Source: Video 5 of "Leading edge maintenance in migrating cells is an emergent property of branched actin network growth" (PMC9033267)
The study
The authors film migrating human neutrophil-like HL-60 cells at high speed, measure fine changes in the shape of the leading edge, and compare them with a computer model of actin filaments growing against a membrane.

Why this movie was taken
It is the vehicle control for the drug experiments (Latrunculin B, which sequesters actin monomers, and the Arp2/3 inhibitor CK-666). The cell is a DMSO-differentiated HL-60 cell on fibronectin-coated glass under a 1% agarose pad containing 1 nM fMLP (to enhance migration) and 0.1% DMSO, with no drug. Cells were imaged about 45 min after plating, at 37 °C. Single panel, phase contrast, 100x objective, no fluorescent marker: cytoplasm looks dark and a bright halo follows the cell edge. The paper's high-speed imaging was at 20 Hz; the frame interval of this file is not stated. The printed clock runs from 0 to 37 sec in the usable frames. Scale bar 5 µm.

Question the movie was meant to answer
Without drug, how do the cell's position, overall shape and leading edge behave over time?

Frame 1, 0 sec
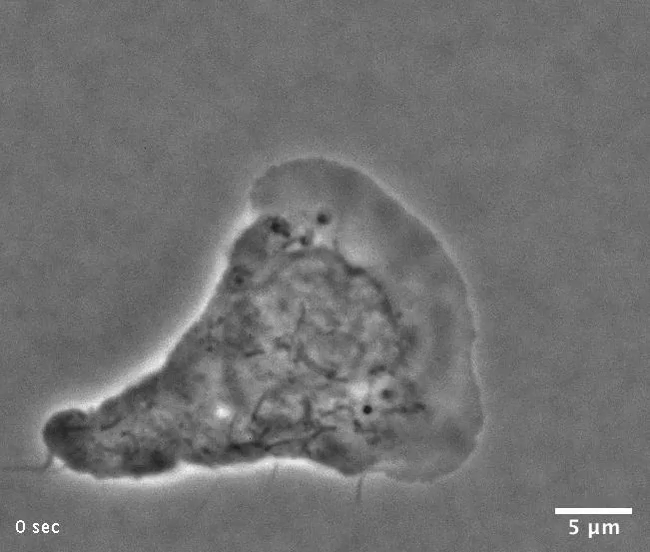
This HL-60 cell is polarized for crawling, with its actin-rich front and contractile rear already separated. A broad, convex lamellipodium wraps the side opposite a narrow tail. It looks pale and almost free of organelles because it is a thin sheet filled with actin network, which excludes larger organelles. Behind it, the thicker, darker cell body holds rounded outlines that are probably nuclear lobes, thread-like structures that are probably mitochondria, and dense granules or vesicles. The body tapers to a knobbed uropod. Fine strands at its tip and along one flank look like retraction fibres, membrane left attached to the fibronectin, which suggests recent movement away from the tail.

In such cells, fMLP receptor signalling activates Rac, and Arp2/3 nucleates branched filaments whose growing ends push the front membrane, while myosin II contraction pulls in the rear. The agarose pad flattens the cell, so its edge can be followed in one plane.

The front contour is smooth overall with slight undulations, the kind of fine shape the study measures. With only DMSO present, monomer supply and Arp2/3 branching should be intact, so the movie tests whether this cell keeps advancing and holds its shape. A single frame cannot yet show speed or edge fluctuations.

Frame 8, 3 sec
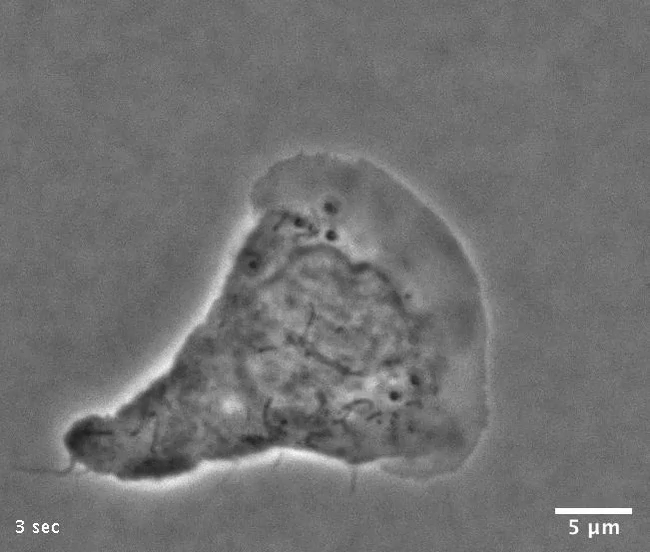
The cell crawls by coordinated protrusion and retraction: over 3 sec the uropod is drawn in by roughly 1.4 µm while the lamellipodium advances by about 1 µm at its most active side and less elsewhere. This amounts to a few tenths of a micrometre per second. The uropod also draws away along its trailing fibre while the strand on the flank keeps its place, so the cell is moving relative to the fibronectin. This confirms the polarity inferred earlier. The tail fibre runs out of the field at 0 sec, so how far it stretches cannot be measured; by 3 sec its faint outer end lies inside the field.

Because the rear outpaces the front, the cell shortens slightly. Myosin II contraction is probably squeezing cytoplasm forward: several granules near the front of the body travel up to nearly 2 µm, farther than the nuclear outline, and dark cytoplasm reaches into the base of the lamellipodium.

The leading edge remodels as it advances. A shallow dent present through 1 sec fills out into a smooth arc by 3 sec, while fine serrations sharpen at the opposite end of the lamellipodium. Local differences in actin growth probably create and erase these features while the broad shape persists.

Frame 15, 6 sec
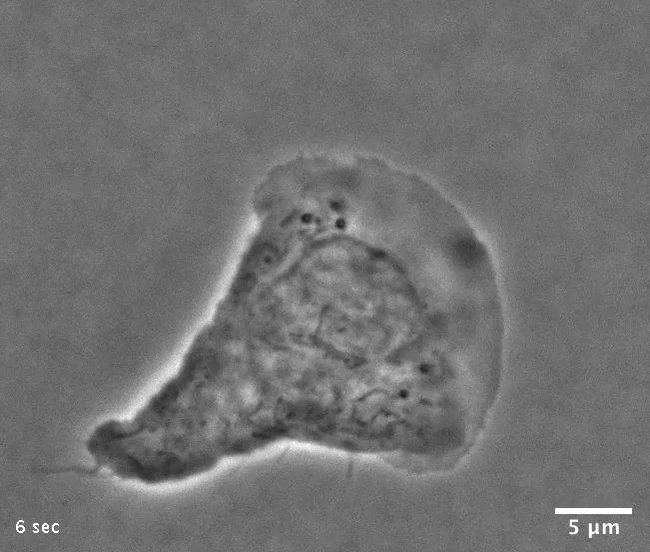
The cell keeps crawling at a similar pace, and protrusion now concentrates in the middle of the lamellipodium. That sector advances roughly 1.2–1.4 µm, while the two lateral ends stall or draw back slightly. The uropod follows by about 1.5 µm, and the cell's longest axis, which runs from the uropod to the stalled lower end, shortens further. The fibronectin grip at the rear is giving way: the outer end of the tail fibre follows the uropod by about 1.1 µm, so the fibre is being peeled off or dragged more than it is being stretched.

The nuclear outline moves forward by about 1 µm and the tracked granules by 0.6–0.9 µm, so the earlier surge of granules past the nucleus was transient.

Just behind the front, a dark patch develops and then stays almost fixed relative to the glass while the edge advances beyond it. It is probably a local thickening or small ruffle. Its stillness would fit an actin network anchored to the substrate and growing at its front, but phase contrast cannot identify actin.

The stalled upper margin looks finely serrated, whereas the advancing sector is smoother.

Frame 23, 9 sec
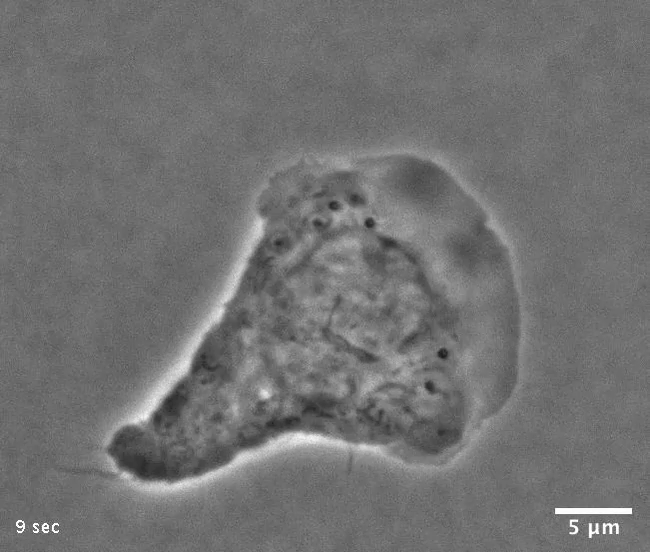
The cell keeps crawling, with its front and rear now nearly matched: the middle of the lamellipodium gains about 1.1 µm and the uropod follows by about 1.3 µm, so the earlier shortening has slowed. The tail fibre again trails with the uropod, while a fibre under the body stays fixed, apparently still attached to the fibronectin.

Protrusion is becoming more sharply bounded. The smooth advancing front forms a step where it meets the stalled lower flank, and a new notch splits it higher up. At the serrated upper flank the edge draws back slightly and granule-containing cytoplasm moves in, so the organelle-free sheet there is being lost. Actin growth has probably weakened in the flanks, although higher local adhesion or tension could also hold them back.

A second dark patch forms behind the front and hardly moves, while the first fades as the edge leaves it behind, strengthening the thickening-or-ruffle reading. Several granules travel 1.5–2 µm, again outpacing structures over the nucleus, so the forward surge recurs.

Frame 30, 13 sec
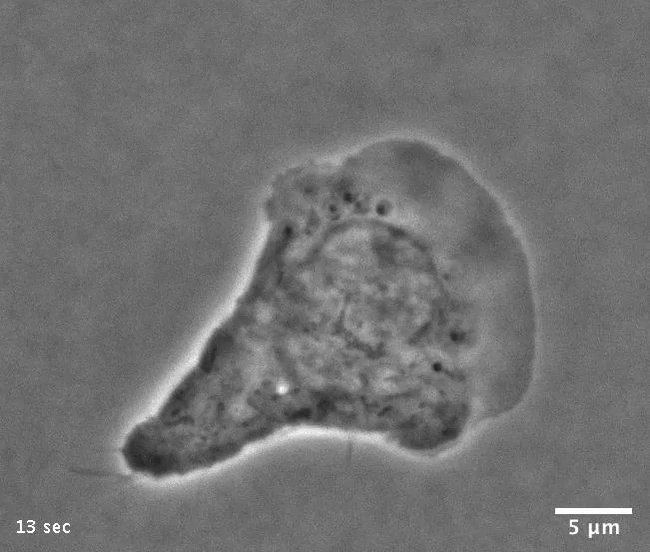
The cell now translates with front and rear nearly balanced: the lamellipodium gains about 1–1.3 µm and the uropod follows by about 0.9 µm, so the earlier shortening has stopped. The tail fibre trails along while the one under the body stays put.

The lamellipodium repairs its own contour. The notch persists as the edge advances to about 12 sec, then nearly fills, so the lagging membrane there has caught up. New branched filaments spreading sideways along the edge could do this, as could membrane tension. The dark patches become fainter and more diffuse, as expected of short-lived thickenings.

By contrast, both flanks draw in by roughly half a micrometre, leaving clear steps at each end of the smooth arc. Protrusion is therefore confined to one sector while the flanks join the retracting body.

Granules near the front of the body move about 1.2–1.4 µm, whereas a thread-like structure over the nucleus moves only 0.7–0.9 µm, the same as the nuclear texture around it. The thread, probably a mitochondrion, becomes wavier; local flow could be bending it, though a focus shift is possible. The granules lie in more mobile cytoplasm than the material over the nucleus.

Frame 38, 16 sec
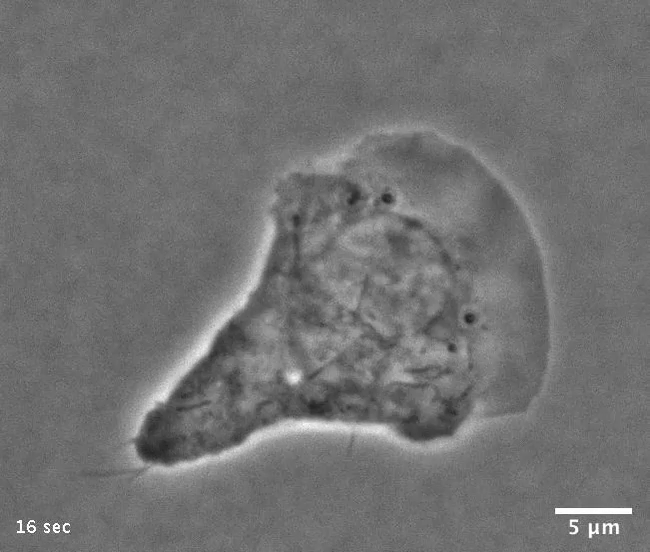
The cell keeps translating at a near-constant pace: the middle of the lamellipodium gains about 0.9 µm while the uropod and nuclear outline each follow by about 1 µm. Front growth and rear retraction therefore remain matched, as expected with the actin machinery undrugged. The uropod also starts to change heading: earlier it was drawn in almost straight along the tail, and now it turns toward the upper-flank side.

Fine shape still fluctuates on this steady background. The upper part of the front, smooth at 13 sec, becomes gently kinked by 15 sec, so neighbouring membrane segments are advancing unequally. At the other end, the lamellipodium's corner sharpens as the flank behind it draws in by up to 1 µm. The upper flank also retracts, and its scattered granules crowd together, probably through local contraction.

Internal flow stays uneven: granules beside the nucleus move about 1.5 µm, but one near the upper flank moves only about 0.7 µm. The thread over the nucleus moves about 1.1–1.3 µm, close to the nucleus itself. Straighter threads appear in the body and tail, probably mitochondria reorienting or entering focus.

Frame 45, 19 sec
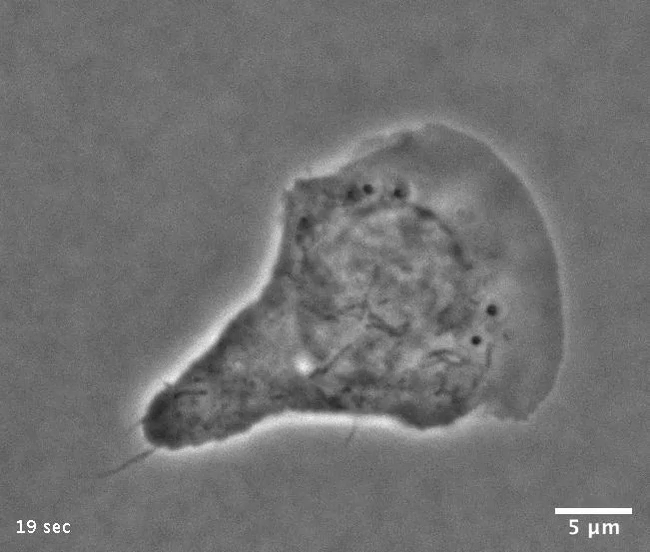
The cell keeps translating with front and rear matched: the middle of the lamellipodium advances about 0.9 µm, the nuclear outline about 1 µm and the uropod about 1.2 µm. The machinery that builds the front and pulls in the rear remains in balance. Most of the uropod's movement is now sideways, toward the upper-flank side, so the tail is swinging round to line up behind the advancing front.

The leading edge again erases its own irregularities. The kinks present at 16 sec flatten into a smooth arc as lagging segments catch up. At the flanks, the granule-rich upper side draws in to a sharper corner, and the adjoining lamellipodium straightens with a dark streak behind its margin, perhaps a fold or thickening. The lower body flank also retracts, yet the lamellipodium's lower corner stays nearly fixed and becomes ragged, probably held by adhesion.

Two granules ahead of the nucleus move about 1.5 µm, against 0.8–1 µm for those near the upper flank, so forward flow remains uneven. The tail fibre pivots with the swinging uropod but stays bent, suggesting that its outer part still drags on the fibronectin.

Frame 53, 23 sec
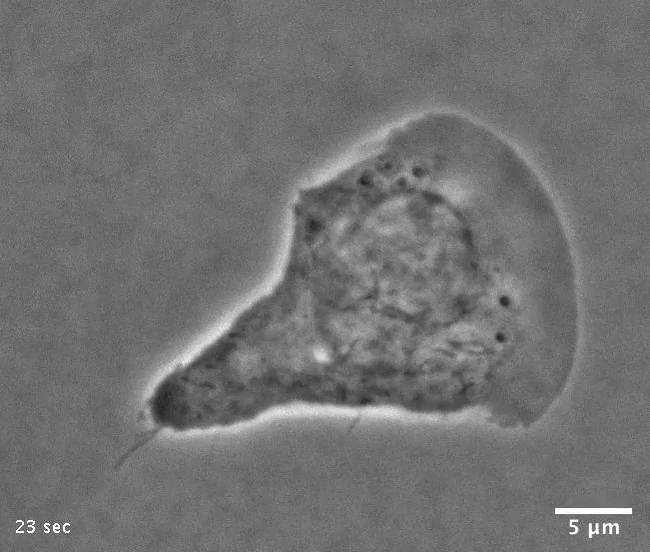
The cell keeps translating with its actin-driven front and contractile rear roughly matched: the middle of the smooth lamellipodium gains about 0.9 µm, and the uropod follows by about 1.3 µm, still swinging toward the upper-flank side. Rear attachment weakens further. The faint, bent outer part of the tail fibre is lost from view by 20 sec, and the remaining fibre is straight and trails the uropod. The outer segment probably peeled off the fibronectin, ending the drag suggested earlier, though it may have broken or left focus. A second, finer strand at the uropod tip, visible until about 21 sec, then gives way to a separate dark speck about half a micrometre across, lying close to where the strand ran. The cell has probably left a scrap of that strand's membrane on the fibronectin.

The upper flank continues to lose its organelle-free sheet. Granules there advance about 1.4–1.9 µm, with a late jump after 22 sec, while the dark streak near the margin disappears and granule-rich cytoplasm occupies its place. These granules lagged earlier, so the fast forward flow shifts between regions; local contraction could drive it. On the opposite side, the bulging body flank draws in by nearly 1 µm, but the ragged lamellipodial corner barely moves, supporting local adhesion there.

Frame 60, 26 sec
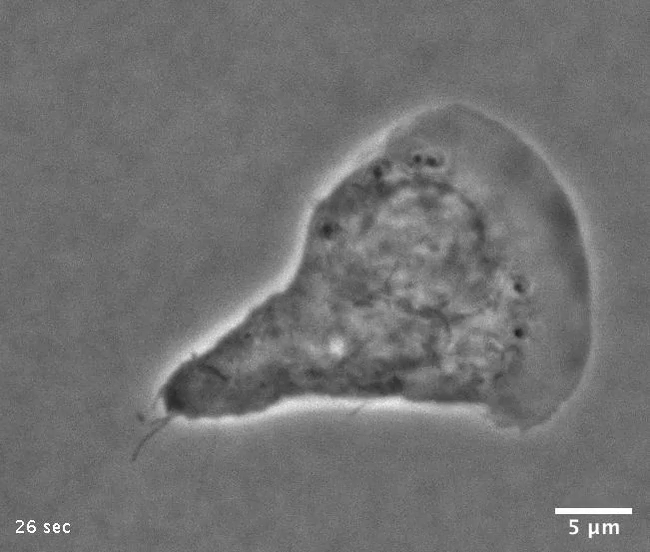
The cell keeps translating with protrusion and retraction matched: the middle of the lamellipodium gains about 0.9 µm and the uropod follows by about 1.2 µm. The rear is still releasing, since the tail fibre's outer end moves about 1.1 µm with the uropod. The short fibre under the body, fixed earlier, now appears to be drawn in with the retracting flank.

The upper flank gives up its pointed corner. It pulls back by more than 1 µm and blunts between 25 and 26 sec, probably because the last local attachment released and cortical tension smoothed the membrane.

The opposite lamellipodial corner stays nearly fixed, while the edge just ahead of it bulges outward into a rounder arc. Actin growth there is probably active beside a held point. A new dark patch strengthens close behind the front by 26 sec, probably another brief thickening or ruffle. Granules ahead of the nucleus move 1.2–1.4 µm, slightly faster than the edge, so forward flow persists.

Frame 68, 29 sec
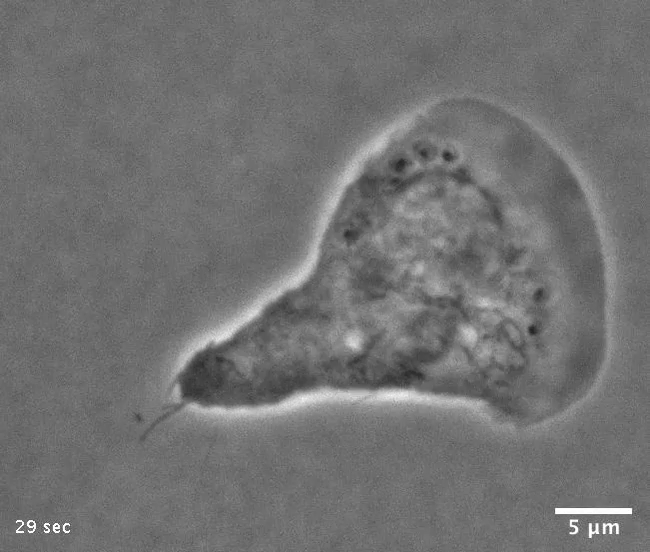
The cell keeps translating at a steady pace, with front and rear matched: the middle of the lamellipodium advances about 1.2 µm, and the nuclear outline and the uropod about 1.2–1.4 µm. The tail fibre's outer end moves about 1.4 µm and so is still being pulled along, while the small dark speck behind the uropod stays where it was left and the tail pulls farther away from it, as expected of a membrane remnant stuck to the fibronectin.

The cell outline becomes smoother. The shoulder on the upper flank draws in by about 1.5 µm and turns into a gentle curve, and nearby granules move about as far, consistent with local cortical contraction. The front becomes a rounder arc. Its dark patch fades into a diffuse band, again fitting a short-lived thickening. The lower corner barely moves but looks less ragged, so the held membrane may be starting to let go.

Looped threads, probably mitochondria, and a second phase-bright spot become distinct behind the front granules. Cytoplasmic rearrangement or a focus change could explain this.

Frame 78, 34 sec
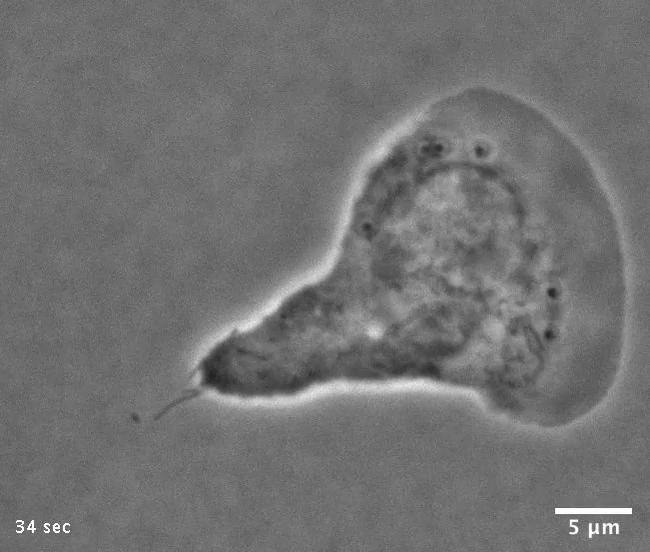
The cell keeps translating without losing its polarity. Over about 4.4 sec the middle of the lamellipodium gains about 1.2 µm, while the uropod and the leading side of the nuclear outline each advance roughly 1.5–1.7 µm, so the rear slightly outpaces the front and the cell shortens by a few tenths of a micrometre to about 1 µm, depending on the axis. The tail fibre is still pulled along, whereas the speck behind it stays put, strengthening its reading as a remnant on the fibronectin. The short fibre under the body is still faintly visible at 31 sec and lost from view by 33 sec, probably drawn in or detached as that flank retracts.

The ragged lower tip of the lamellipodium rounds into a smooth lobe as the edge ahead of it advances, but the notch where it joins the body barely moves. Local adhesion therefore probably persists there, only partly released.

Granules along the upper flank bunch while the foremost one moves about 2 µm and separates toward the lamellipodium. Those ahead of the nucleus move only about 1 µm, so the fastest forward flow has shifted again. The diffuse band behind the front fades.

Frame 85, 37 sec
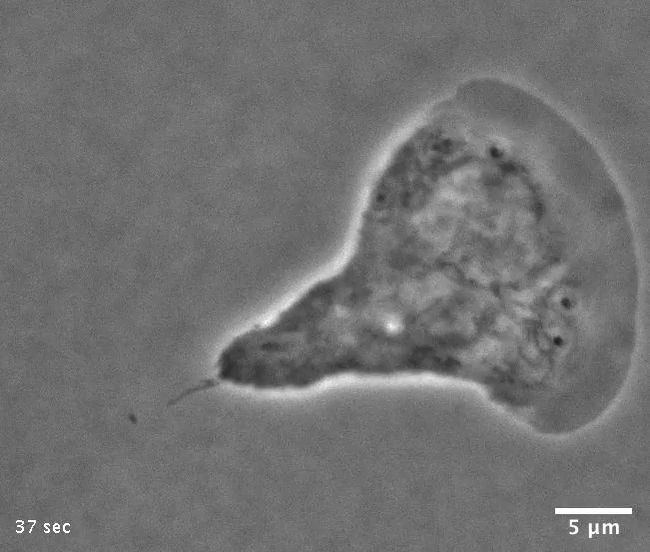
The cell ends the movie still polarized and translating: the middle of the lamellipodium gains about 1 µm, the leading side of the nuclear outline 1.2–1.4 µm, and the uropod about 1.3 µm. The tail fibre is pulled along with the uropod, while the speck keeps its place on the fibronectin.

The lamellipodium also spreads sideways, each lateral end extending by about half a micrometre. At the upper end, a step sharpens from 36 sec between the growing sheet and the flank, which draws in behind it. Actin growth is probably pushing that margin outward beside contracting cortex.

Along the upper flank, one granule moves steadily forward by about 2 µm, against 0.7–1.1 µm for granules nearer the front, so forward flow remains uneven.

Over the whole 37 sec the front has advanced about 12 µm across the field. The background texture and the speck slide slowly rearward together, by about 0.04–0.05 µm per second, as a drifting stage would move them, so relative to the fibronectin the advance is nearer 13 µm, about 0.35 µm per second. Without drug, this cell sustains persistent movement and a broad front while its local edge features come and go.

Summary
This neutrophil-like cell crawls by coupling an actin-rich front to a contractile rear. In such cells, Arp2/3-branched actin pushes the front membrane and myosin II draws in the rear; neither is labelled here.

The front and the uropod each advanced about 12 µm across the field in 37 sec. Allowing for a slow rearward slide of the background texture, this is about 13 µm relative to the fibronectin, roughly 0.35 µm per second. By 9 sec the cell's longest axis, from uropod to lower front, had shortened by about 3 µm as the rear came in and the lower flank withdrew; its length toward the advancing front changed by only about 1 µm. After that, protrusion and retraction stayed nearly matched, with slight shortening again by 34 sec.

From 6 to 13 sec, protrusion narrowed to the central lamellipodium while both flanks stalled and joined the retracting body. A notch formed at 9 sec and nearly filled by 13 sec; kinks near 15–16 sec flattened by 19 sec. The uropod swung toward the upper-flank side between 13 and 23 sec. The upper flank's pointed corner blunted between 25 and 26 sec, probably when an attachment released. The ragged lower lamellipodial corner had rounded by 34 sec, and the sheet spread sideways by 37 sec. The tail's retraction fibre was dragged after the uropod and lost its outer part by 20 sec; a finer strand beside it gave way to a speck by 23 sec.

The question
Without drug, this cell moves persistently, with no pause or reversal in the frames shown. The nucleus follows a gentle curve, veering toward the upper flank until about 19 sec and then easing back, while the tail swings round more sharply to line up behind it. The cell keeps its broad front and tapered tail throughout (0, 19 and 37 sec), although the flanks change, especially between 0 and 9 sec. Its leading edge stays a smooth arc overall, while dents, notches and kinks appear and fade within seconds (3, 9–13, 15–19 sec).

The movie answers clearly for position and overall shape in this cell. It answers only partly for the leading edge, because this file gives a new image only about once per second and the fine fluctuations need contour tracking at high frame rate. One cell cannot show typical behaviour or, alone, any drug effect.

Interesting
1. Dark patches form just behind the front (6, 9 and 26 sec). Early ones hardly move on the glass and fade as the edge passes on. They could be brief thickenings or ruffles in substrate-anchored actin. Similar dark areas lie near the front of the latrunculin-treated cell in a companion movie, so they are probably not peculiar to this cell. I am moderately sure they are real structures, but unsure of their composition. Simultaneous actin labelling and interference or TIRF imaging would test this.

2. Granules ahead of the nucleus at times outrun the edge, and the fastest region shifts (3, 9, 23, 34 sec). Contraction-driven cytoplasmic flow could explain this, as could transport on microtubules. The uneven motion is fairly certain; its cause is not. Granule tracking with a myosin reporter, blebbistatin or nocodazole would separate them.

3. A speck about half a micrometre across appears behind the uropod by 23 sec, close to where a fine strand had run, and keeps its place on the substrate as the cell leaves (37 sec). It could be membrane torn from that retraction fibre, perhaps resembling a migrasome, which in other cells arises at the tips or junctions of retraction fibres (PMC11473597), or simply debris uncovered by the cell. I am moderately confident that it is a membrane remnant, but not that it is a migrasome. Membrane dye, tetraspanin and integrin labelling, followed by electron microscopy, would distinguish these.

